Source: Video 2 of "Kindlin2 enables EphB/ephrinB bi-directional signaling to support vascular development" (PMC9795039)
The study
The authors study ephrinB2, a membrane ligand for the receptor EphB4, and the binding of the protein kindlin2 to its cytoplasmic tail. They use cultured cells and zebrafish embryos, where they examine the developing trunk blood vessels.

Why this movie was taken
It is one of a set comparing blood circulation in uninjected embryos and in embryos injected with wild-type or kindlin2-binding-mutant (4A) ephrinb2a mRNA. This embryo received wild-type ephrinb2a mRNA (500 pg per embryo, at the one-cell stage) and was filmed at 30 hours post-fertilization. It is a single view of the trunk and appears to be a transmitted-light image with no fluorescent marker visible. The authors drew the overlays: red lines outline the lumen of the artery (dorsal aorta), blue lines the lumen of the vein (posterior cardinal vein), arrowheads indicate blood flow direction, and a dashed cross marks a site of interest. Frame interval, playback speed and scale are not given.

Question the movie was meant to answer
How, and along what path, do blood cells move through the trunk vessels of this embryo?

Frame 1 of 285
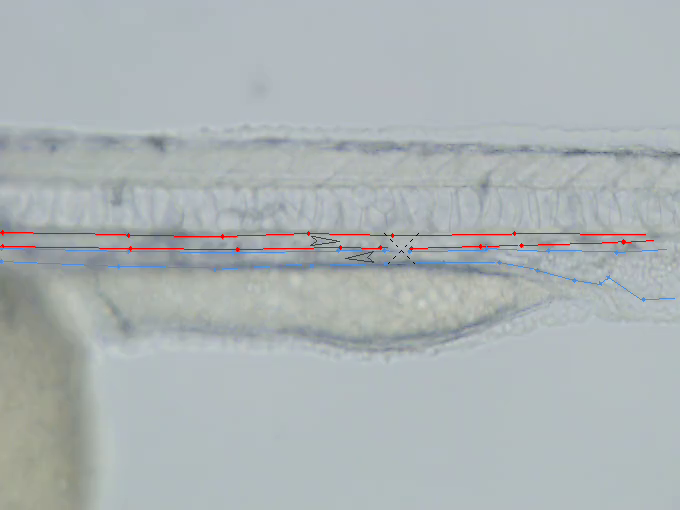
The trunk of this 30-hour embryo carries its first circulatory loop: the dorsal aorta runs beneath the large vacuolated cells of the notochord, and the posterior cardinal vein lies just below it, above the yolk extension. The heart normally drives blood cells tailward through the aorta, and they return headward through the vein, as the authors' opposed arrowheads indicate. The two endothelial tubes must stay separate along the trunk, otherwise blood can short-circuit before reaching the tail. In zebrafish and mouse, arterial ephrinB2 and venous EphB4 help sort endothelial cells into the two vessels. Kindlin2 binding to the ephrinB2 tail may influence that signalling. Here extra wild-type ephrinb2a was supplied to the whole embryo, not just to arterial cells, so the test is whether excess ligand disturbs the separation.

The axial tissues look well formed, and both vessels are outlined as long lumens, with the venous outline widening behind the yolk extension. At the cross, the traced aortic floor and venous roof are both interrupted, so the authors probably suspect an opening between them. The unlabelled walls are too faint to confirm it, and a single frame cannot show flow; the paths of blood cells must decide.

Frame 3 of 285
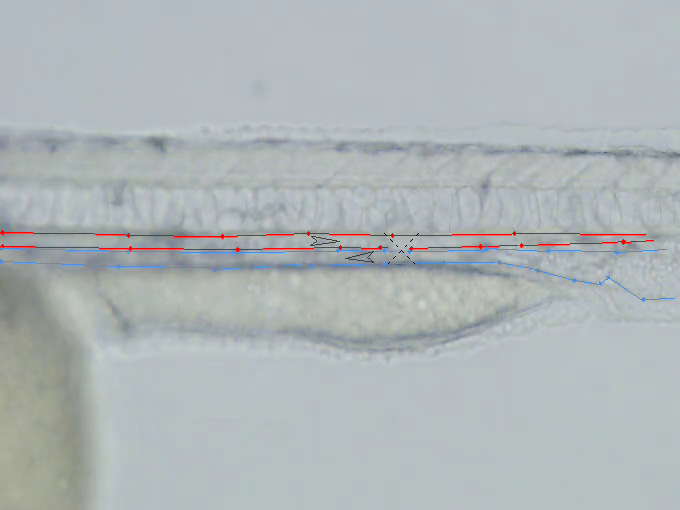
The trunk stays still over these two frame steps. The notochord cells, the somites and the yolk extension hold their positions, with no muscle twitch, so motion confined to the lumens can be read as blood rather than body movement.

Inside the aorta, headward of the cross, blood cells are already shifting. In the first frame small dark cells sit in a row along the lumen floor, and two frames later the row has regrouped, while the notochord just above keeps its pattern. At this age these are mostly primitive erythrocytes, pumped in pulses by the heart. The cells are alike and closely spaced, so one cannot be matched securely to the next across these frames, and the direction of flow is not yet settled.

No cell is seen passing from artery to vein at the cross. That does not argue against an opening, because the interval is too short to expect a crossing.

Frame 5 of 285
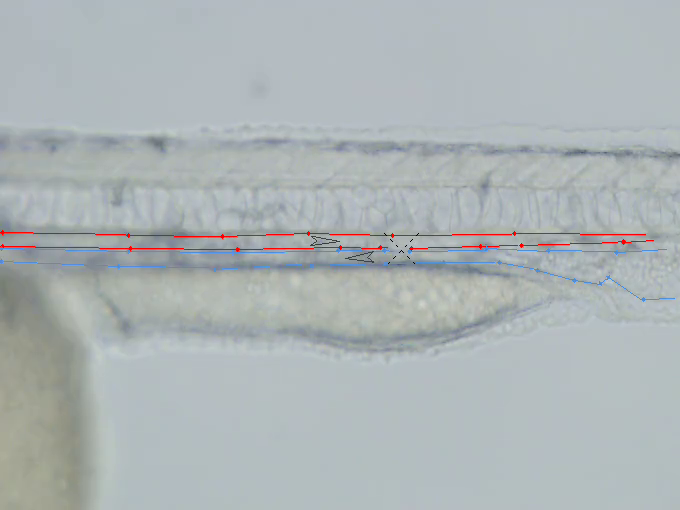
Blood cells in the headward aorta keep moving over these two frame steps. Just headward of the cross, one dark cell advances tailward by more than its own diameter, the direction expected of aortic blood. In the stretch nearer the head the row of cells shifts too, but the cells are so evenly spaced that forward flow and a brief backward rebound cannot be told apart there.

The broad, blurred patches along the headward aorta and vein behave differently. They keep their positions and shapes, including one that straddles the aortic roof and overlaps the base of the notochord. Material carried by the bloodstream should shift and stay within the walls, so these are more likely fixed tissue, perhaps early melanophores or cells lying over the vessels.

Tailward of the cross the aorta shows no moving cells. The suspected opening remains untested, since no cell has yet been followed through it.

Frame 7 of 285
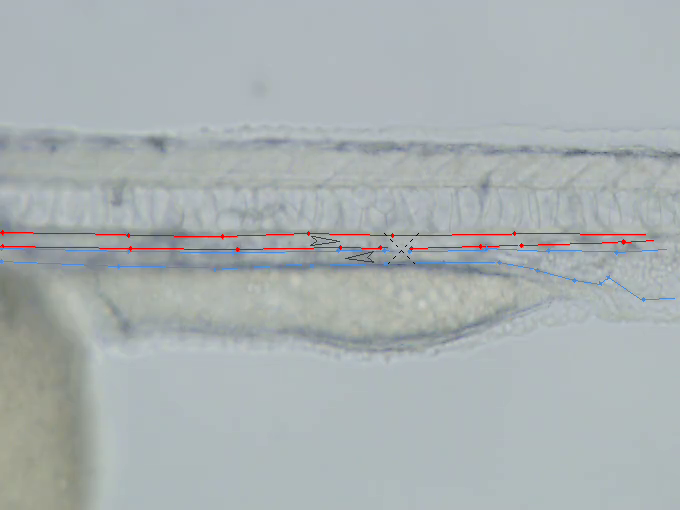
The aortic blood nearly pauses here. The cells just headward of the cross creep tailward by less than half a cell diameter, so the column moves in steps rather than as a steady stream. That fits a young heart driving a short, cell-crowded column, although the video compression may sharpen the pauses.

The rounded, granular cells inside and beside the widened venous outline behind the yolk extension stay put. In zebrafish of this age, that region holds the forming caudal vein plexus and the posterior blood island, where blood progenitors lodge among endothelial cells. Some of these cells are therefore probably resident rather than circulating, so cells lying within the traced vein cannot be counted as flow unless they move.

At the cross, no cell can be followed through the gap between the vessels, so a connection there is neither supported nor excluded.

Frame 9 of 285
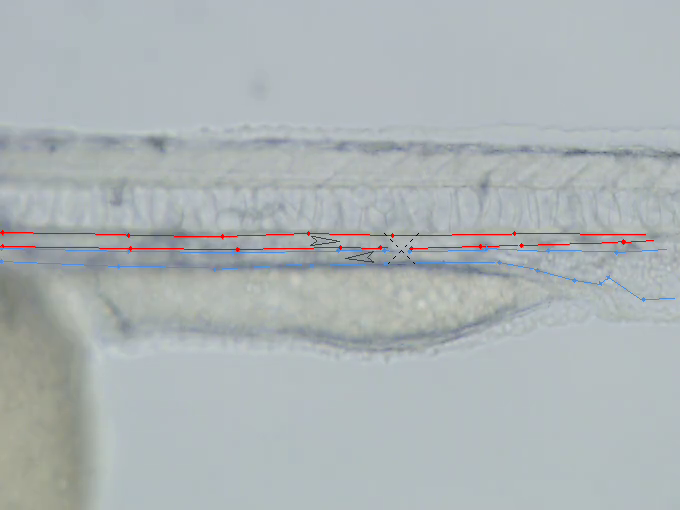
The aortic blood moves again: in the stretch nearer the head, a clump of cells slides tailward by more than a cell diameter, and the row just headward of the cross regroups. The notochord above does not move with them, so this is flow within the lumen. The vein shows only faint changes, and its direction cannot yet be read.

Traffic already differs on the two sides of the cross. The aorta headward of it is crowded and changing, whereas tailward of it no cell appears and the lumen varies no more than still tissue. The authors' two arrowheads likewise both lie just headward of the cross, and none is drawn tailward of it. If the cross marks an arteriovenous opening, blood would probably leave the aorta there and return headward through the vein, since that route offers less resistance than the longer loop through the tail. The difference in traffic fits this, but a complete block at the cross could look the same. Telling them apart requires cells that pass from aorta to vein and move on headward.

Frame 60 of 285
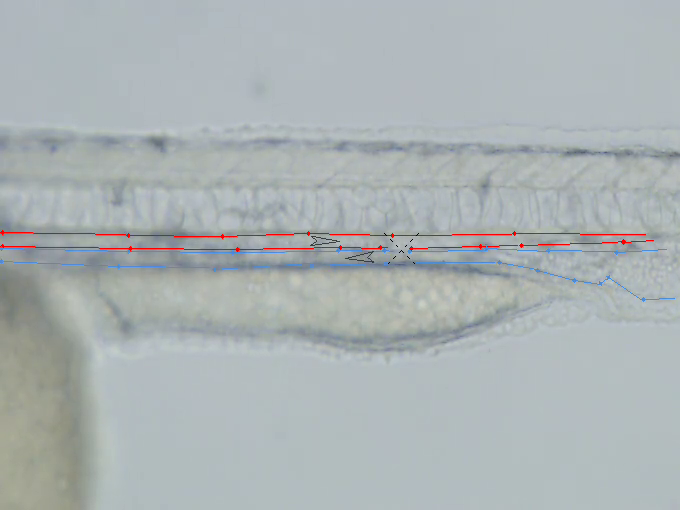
The aortic blood reveals its behaviour over this longer interval: a packed column of cells advances tailward in a stop-and-go manner and ends at the cross. The column rests around frames 17–28 and steps forward. Around frames 33–38 its cells, most clearly midway along, drift back headward, by about a cell diameter at most, before it advances again. A brief rebound like this would be expected if a weak heartbeat pushes blood against resistance and the elastic vessel recoils between pushes, though no heart is in view. The notochord, somites and yolk extension do not move, so the motion belongs to the blood.

Cells come up to the cross and do not continue along the aorta. One cell reaches it at about frame 56, and at frame 60 a cell of similar size lies directly ventral to the gap, at the level of the vein. The same cell was not followed through every frame, so this is good but incomplete evidence for an opening in the aortic floor.

Tailward of the cross, both lumens remain free of moving cells. The caudal aorta is therefore receiving little or no blood, as a shunt would predict.

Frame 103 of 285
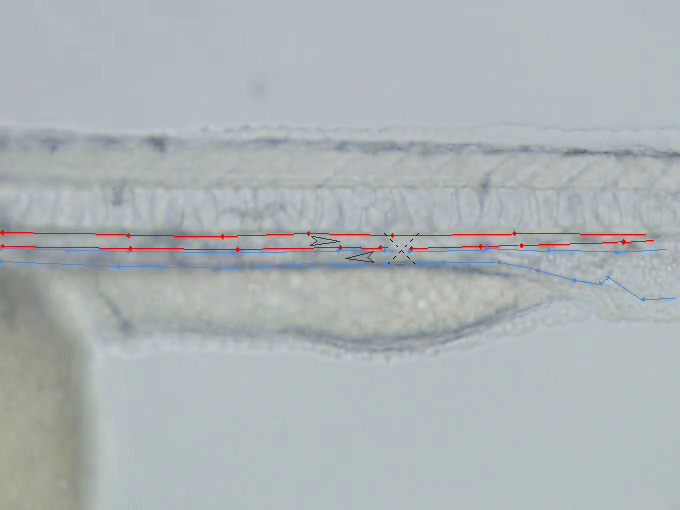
Blood now visibly runs in opposite directions in the two vessels. In the aorta, single cells travel tailward toward the cross at roughly one cell diameter per frame. In the vein beneath, cells leave the region of the cross and travel headward at a similar speed. The notochord shows no such directional movement.

At the cross, cells occupy the break between the traced walls. One sits astride the gap around frames 72–74, and another lies just inside the vein there a few frames later. Just before, around frames 62–74, cells shift headward along the vein from the cross. Cells enter the vein at the same place where they vanish from the aorta, which is what an arteriovenous opening would do, although the poor resolution leaves the identity of each cell across the turn inferred.

The packed aortic column thins as this happens, with cells filling about a third as much of the lumen as at the start. The crowd upstream of the cross therefore seems to drain through the opening rather than pile up behind a block. Tailward of the cross, neither lumen shows moving cells, and no blood pools outside the walls.

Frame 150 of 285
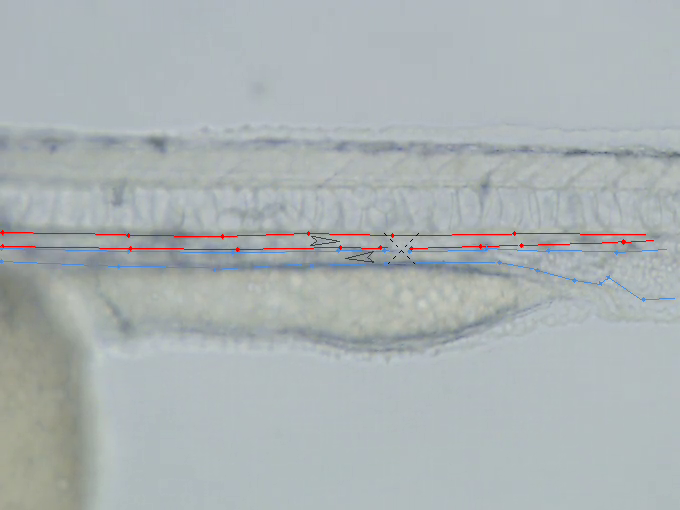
The short circuit keeps working. In the aorta, cells still arrive from the head in tailward bursts, then linger in the last stretch before the cross: one near mid-stretch holds for about a dozen frames, and others inch forward. Slowing just upstream of a narrow or awkward turn would produce this, as would weak heartbeats.

At the cross, a cell sits within the break between artery and vein around frames 120–122. Later, around frames 139–146, a cell appears in the vein directly beneath the gap and moves headward by two to three cell diameters. Together these positions trace the route aorta, opening, vein, with each step seen in cells that may not be the same one.

Tailward of the cross, both lumens stay free of travelling cells, so blood is not reaching the tail by the aorta in any amount visible here. Neither vessel widens and no blood collects outside the walls, which suggests that the opening relieves the aorta rather than letting blood leak into tissue.

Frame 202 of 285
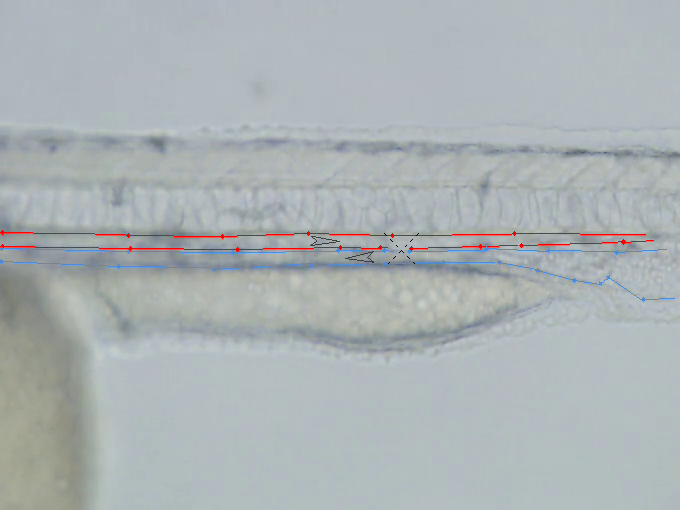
The aorta now carries far fewer cells, filling only about a fifth as much of the lumen as at the start, which makes individuals easier to follow. Separate cells run tailward, slow as they near the cross and do not continue beyond it. One travels quickly and then creeps over the last stretch, around frames 178–190. The earlier crowd upstream of the cross has gone and has not reappeared farther down the aorta, so it probably left through the opening.

Cells occupy the break between the traced walls at about frames 172 and 196, caught on the aortic side of the turn and within the gap. In the vein, movement is sparse but still headward where a track can be made out. The thinning probably means that fewer cells are entering this loop for now, not that the opening has closed.

The trunk tissues hold their places, both lumens keep their width, and the vessels tailward of the cross remain without moving cells. The route is therefore stable even as the number of cells using it falls.

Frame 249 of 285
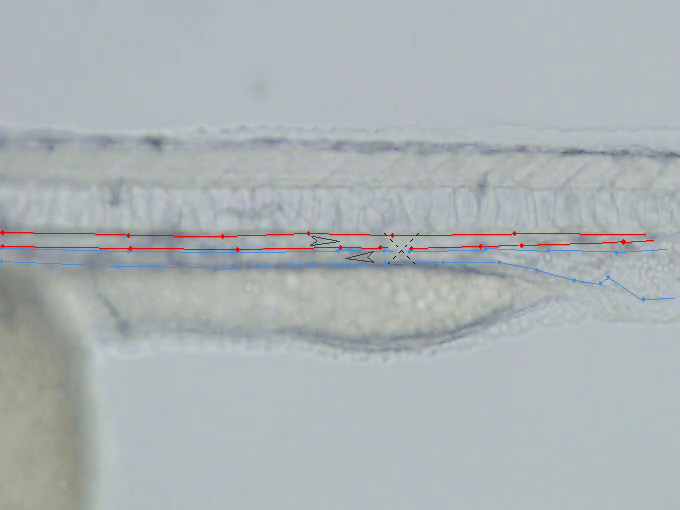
The embryo twitches. Around frames 218–222 the trunk jerks headward and recoils. The caudal trunk moves most, by about a tenth of the trunk's depth, the yolk extension moves less than half as far, and the yolk ball and a speck in the background do not move. Such a graded shortening is a contraction of the trunk muscle, not a shift of the dish. Zebrafish embryos make spontaneous coiling movements from 27 to 36 hours [PMC10293418]. The trunk does not return fully and rests slightly headward of its old position, while the drawn outlines stay put and so no longer match the vessels exactly.

The circulation survives the jolt. Before it, cells were still reaching the cross through the aorta, and after it single cells again move tailward along the aorta toward the cross. Tailward of the cross no travelling cell appears on either side of the twitch, so the contraction did not force blood down the caudal aorta.

The granular cells behind the yolk extension shift with the trunk but do not circulate. Resident progenitors, plexus endothelium or stranded erythrocytes would look alike without a marker.

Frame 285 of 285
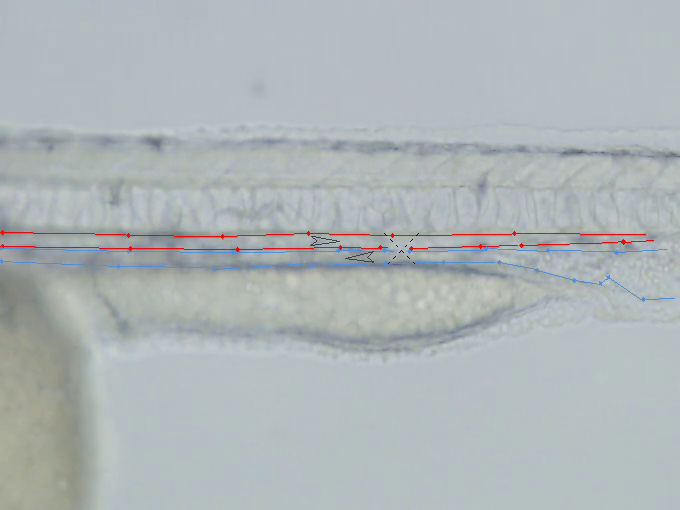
The short circuit is still open at the end, and one passage shows it best. A cell reaches the end of the crossed stretch of aorta at about frames 250–252. By frame 254 a cell lies below the gap at the level of the vein, lingers there for some six frames, and then moves headward along the vein to about two cell diameters away by frame 266. The jump across the gap itself falls between frames, so identity is inferred, but the aortic arrival, the position beneath the opening and the headward departure occur in the right order. Other cells continue to run tailward in the aorta toward the cross, and none is seen beyond it.

Blood therefore leaves the aorta here and returns headward without visiting the tail, as the authors' arrowheads propose. Excess ephrinB2 outside its normal arterial domain probably disturbed the EphB4-dependent sorting that separates the two vessels, but the movie shows the flow, not that cause. Whether kindlin2 binding matters depends on comparing several uninjected, wild-type-injected and 4A-injected embryos, since one embryo could have a shunt for unrelated reasons. The trunk, now still, keeps its slightly headward resting position.

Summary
In this embryo blood takes a short circuit through the trunk. Primitive erythrocytes travel tailward in the dorsal aorta as far as the cross above the yolk extension, leave the aorta there, and run headward in the cardinal vein just below. Neither vessel tailward of the cross carries a visible moving cell.

The movement is faint but real: the aorta headward of the cross varies about twice as much as still tissue, while tailward of the cross it varies no more than the notochord. Early on the aortic column is packed and moves in steps, with a brief headward rebound around frames 33–38. It then thins, from cells filling about a tenth of the traced lumen to one or two percent by frame 202, and single cells can be followed at roughly a cell diameter per frame.

Around frames 218–222 the trunk muscle twitches and the trunk settles slightly headward of its old position. Flow toward the cross continues afterward. The brightness of the whole field also flickers regularly, but this affects tissue and background alike and is not a heartbeat.

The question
Blood cells move tailward in the aorta, cross into the vein at the marked site and return headward, so the path is an arteriovenous shunt rather than the full loop through the tail. Three findings support this: opposite directions in the two vessels, the end of aortic traffic at the cross, and cells seen in the gap and then beneath it before moving headward (clearest at frames 250–266). The instant of crossing is not resolved, so the identity of a single cell through the turn is inferred. In the uninjected embryo of the same study (Video 3) and a 4A-injected embryo described as having a normal loop (Video 5), the same measurement finds aortic movement continuing well toward the tail. That makes it unlikely that caudal traffic was simply missed here. The movie does not show why the opening formed. Excess ephrinB2 disturbing EphB4-dependent sorting is a reasonable inference; in the mouse retina, the ephrinB2–EphB4 balance governs endothelial sorting and arteriovenous patterning [PMC10991410].

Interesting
First, the aortic blood is crowded and even slips backward before it clears. Another embryo given wild-type ephrinb2a (Video 1) is described as having blood blocked and moving to and fro in the aorta. A narrow opening may therefore lie between a full block and a free shunt, which is a guess from two embryos. Measuring opening width with an endothelial reporter, together with cell speed and heart rate, would test it.

Second, the twitch moved the caudal trunk most and the yolk ball and a background speck not at all, so stage movement is excluded and muscle contraction is very likely. It did not visibly push blood past the cross. Imaging the same site during evoked twitches would show whether the caudal aorta is closed or merely bypassed.

Third, granular cells stay in and beside the widened vein behind the yolk extension. They could be resident progenitors, plexus endothelium or erythrocytes stranded by absent caudal flow, and my confidence in any one identity is low. Imaging gata1 and kdrl reporters together, with cell tracking in all injection groups, would separate these. Somites and notochord look well formed although the mRNA was given to the whole embryo, so vessels may be more sensitive to excess ligand; a dose series with tagged ephrinb2a would test that.

